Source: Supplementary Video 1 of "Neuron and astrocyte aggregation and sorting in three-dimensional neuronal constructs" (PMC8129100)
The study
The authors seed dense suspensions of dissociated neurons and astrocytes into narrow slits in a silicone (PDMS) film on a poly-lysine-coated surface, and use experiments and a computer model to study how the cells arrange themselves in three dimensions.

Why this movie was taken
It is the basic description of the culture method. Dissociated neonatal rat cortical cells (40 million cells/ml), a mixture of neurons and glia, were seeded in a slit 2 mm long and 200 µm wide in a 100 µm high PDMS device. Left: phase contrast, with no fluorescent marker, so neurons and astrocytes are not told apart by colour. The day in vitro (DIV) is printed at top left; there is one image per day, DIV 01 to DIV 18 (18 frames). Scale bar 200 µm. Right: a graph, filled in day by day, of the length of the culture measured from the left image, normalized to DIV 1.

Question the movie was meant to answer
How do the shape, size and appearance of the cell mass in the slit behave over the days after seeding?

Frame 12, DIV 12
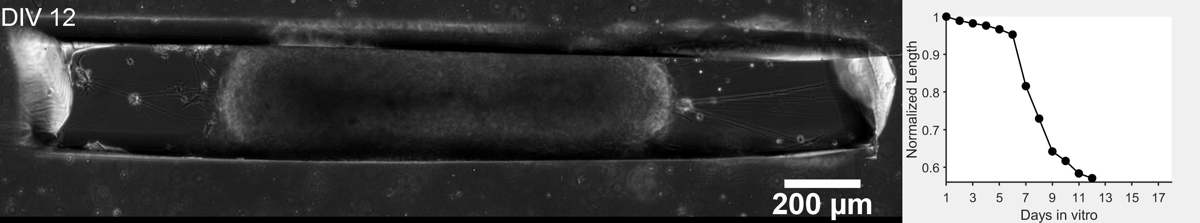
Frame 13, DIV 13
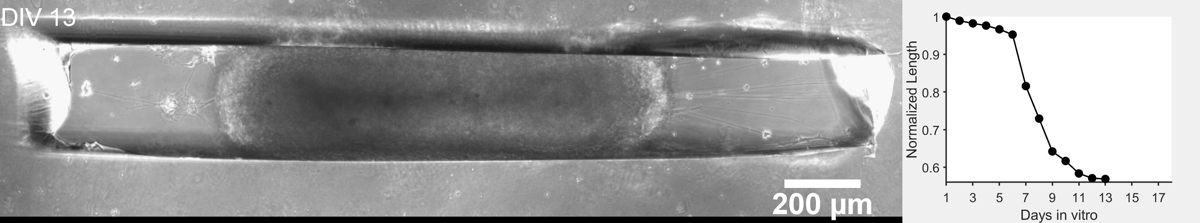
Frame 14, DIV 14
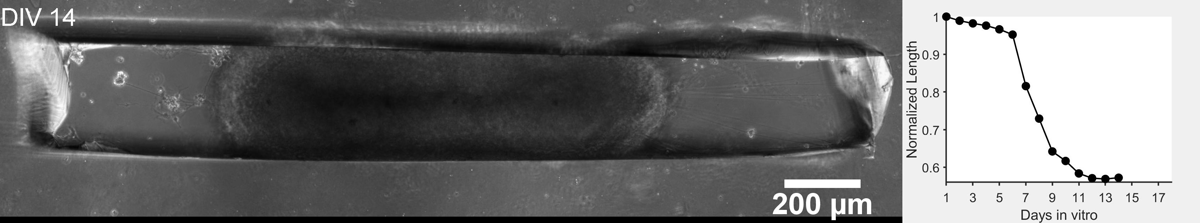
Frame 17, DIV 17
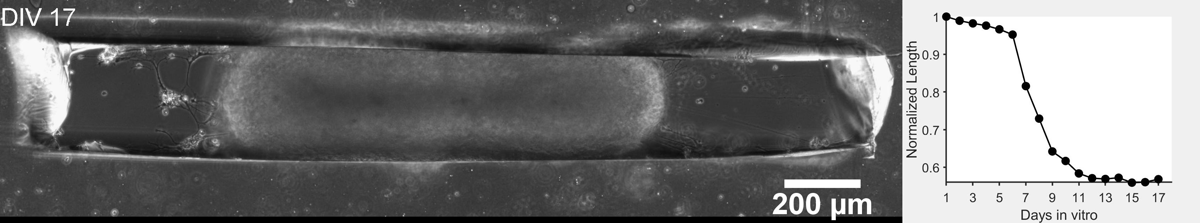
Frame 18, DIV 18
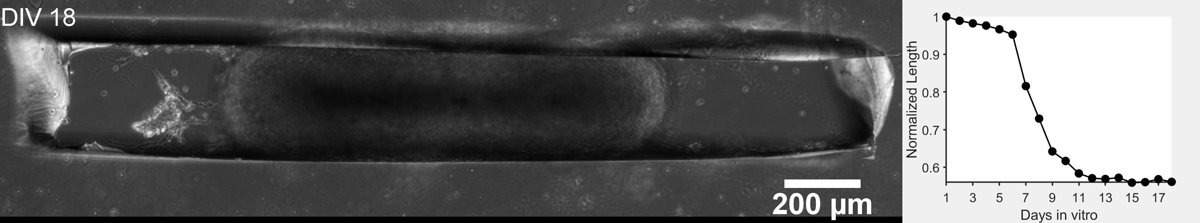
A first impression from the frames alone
A thin bright line spreads along the flank-wall boundary over several days, mostly after shortening has nearly stopped. Seen: through DIV 9 the flank meets a uniformly dark wall band. At DIV 10 a thin bright line appears at the boundary on the side of the close-up nearer one retracted front. It covers roughly half the field at DIV 11, more at DIV 12-13, and all of it from DIV 14. At the same time the dark band beside it becomes brighter and textured, mainly alongside the surviving tissue. The notes treat the flanks as unchanged. Inference: the interface may be peeling like a crack running inward from the free end, the compacting tissue may be lifting or tilting the soft silicone edge, or cells may be climbing onto or under the silicone. In each case the tissue would still be changing mechanically during the 'plateau', and side anchorage would be failing slowly while length is steady. A change in focus or tissue height altering the phase halo is the main alternative, but a directional advance over four or five days is less expected from that.

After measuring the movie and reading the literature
Tissue's side wall is slowly overgrown or obscured
In the one culture filmed, a silicone wall gains a bright edge line and textured patch beside the shortened brain-cell tissue, spreading about 0.3 mm in six days, while the wall beside the emptied left part of the slit stays unchanged; cell outgrowth is the likeliest but untested cause.

What cannot be settled comes first. The movie has no label, no depth and no focus series, so the cause is untested, and the spreading is seen in one culture, on one of two flanks.

As the cell mass shortens, the left stretch of wall it leaves behind looks much the same from day to day. The upper wall still bordering tissue does not. From DIV 9, a day earlier than first noted, a textured patch appears in the dark wall band near the left shoulder, soon with a thin bright line at its inner edge. It is absent on 8 of 8 days before and present on 10 of 10 days after. Its left edge stays put while its right edge advances about 315 um by DIV 15, with small reversals. About 60% of the advance is over by DIV 12, so it overlaps the tail of shortening. A second patch forms separately near the right end, and the line covers only about 40% of the flank. The lower flank shows no line, only local texture loss and a variable haze.

This is more than noise or a general focus change: the wall's own texture is preserved beside the empty floor and lost beside tissue, from the left shoulder inward.

Three causes remain. Cells or processes passing along, over or under the silicone fit best (about 50%): the patch is granular, changes between days, then settles, and one of the wall specks checked disappears under it. A stained culture in the paper shows astrocyte processes and nuclei in patches beyond both flanks, and the same laboratory reported neurites climbing silicone walls. Light shining through thicker tissue comes next (about 25%): a haze followed the retracting right end on DIV 7-9, and all three rat cultures of Fig. 8b show a band beside tissue; but patch contrast does not follow tissue brightness. Peeling or a tilted lip (about 20%) gained weight on rechecking: the outer rim appears shifted inward by 10-13 um beside the patch, as one peak in 30 of 32 blocks, not as old and new rims overlaid as I had argued. Against it, silicone just outside hardly moves, no gap is resolved, and the patches are unconnected.

The passages read do not mention the change, though two figures show likely end states. The second movie is a simulation. I rate this a real but modest observation, probably a known kind of outgrowth past an imperfect boundary. It cautions that a plateau in length need not mean that the sides are unchanged; it does not show that side anchorage fails.

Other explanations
1. Optical change (thickening tissue scattering or refracting light through the wall): about 25%. For: tissue darkens over the same days; patch edge against tissue brightness Spearman -0.55 (p=0.10, 10 days), in the expected direction; the Fig. 8b bands run alongside tissue; a wall haze maximum moved left with the retracting right end on D7-9 (726, 669, 637 px); the lower haze is variable from day to day. Against: patch contrast does not follow tissue brightness (Spearman 0.006); fixed left edge, patchy spread. A global focus or brightness change is unlikely because empty wall in the same frames keeps its texture.

2. Peeling, or a wall lip lifted or tilted: about 20%. For: the outer rim lies 4-5 px (10-13 um) nearer the tissue only beside the patch, and at D11-12 this shift extends past the end of the bright patch. I had argued that old and new rims were superposed; the test rejects that: at D9-12, 30 of 32 blocks at x=260-340 show a single rim peak, so the rim appears shifted, not overlaid. Against: silicone just outside moves 0.5 px or less on the upper side (up to 0.9 px on the lower side, not clearly toward tissue); no gap is resolved; two unconnected patches; inference: elastic bending of silicone by 10 um is unlikely for so soft a tissue, though a debonded lip could move. Could coexist with ingrowth.

3. None of these, about 5%.

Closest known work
Nearest opened: PMC7573570 (passages; same laboratory): neurites climb over walls of closely spaced (100 um) silicone microwells and bridge clusters from DIV 6. Same: dissociated neural cells crossing a silicone wall (80 um). Differs: small wells, confinement good at 270 um spacing. Left as new: only the day-by-day spread of a bright line and patch along one flank, in one culture.
PMC10311220 (opened, passages): astrocytes migrate out of hippocampal aggregates and tile the surround; no wall.
PMC8129100 (source, opened): Figs 2a and 8b as end states.
PMC6308197 (opened, passages): contraction of rod microtissues within 24 h; dental cells, no wall peeling in passages read.
PMC3765352 (abstract only): hippocampal neurites crawl over low silicone lines.
Searches for tissue peeling from or deflecting a silicone wall found no close match.

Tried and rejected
My own superposed-rims argument against wall movement: tested and withdrawn. Global focus or display scaling: not sufficient, given the empty wall; D13-14 illumination makes absolute contrast unreliable. Stage shift of 2.5-3 px from D13-14: corrected. Regular wrinkling: spectral peaks of 10-25 px in the patch, no stable period. Bulk silicone displacement: small, inconsistent. Automatic tissue-front tracking failed after D12 and was not used. Earlier statement that the lower flank is without change: narrowed, since texture is lost locally there.

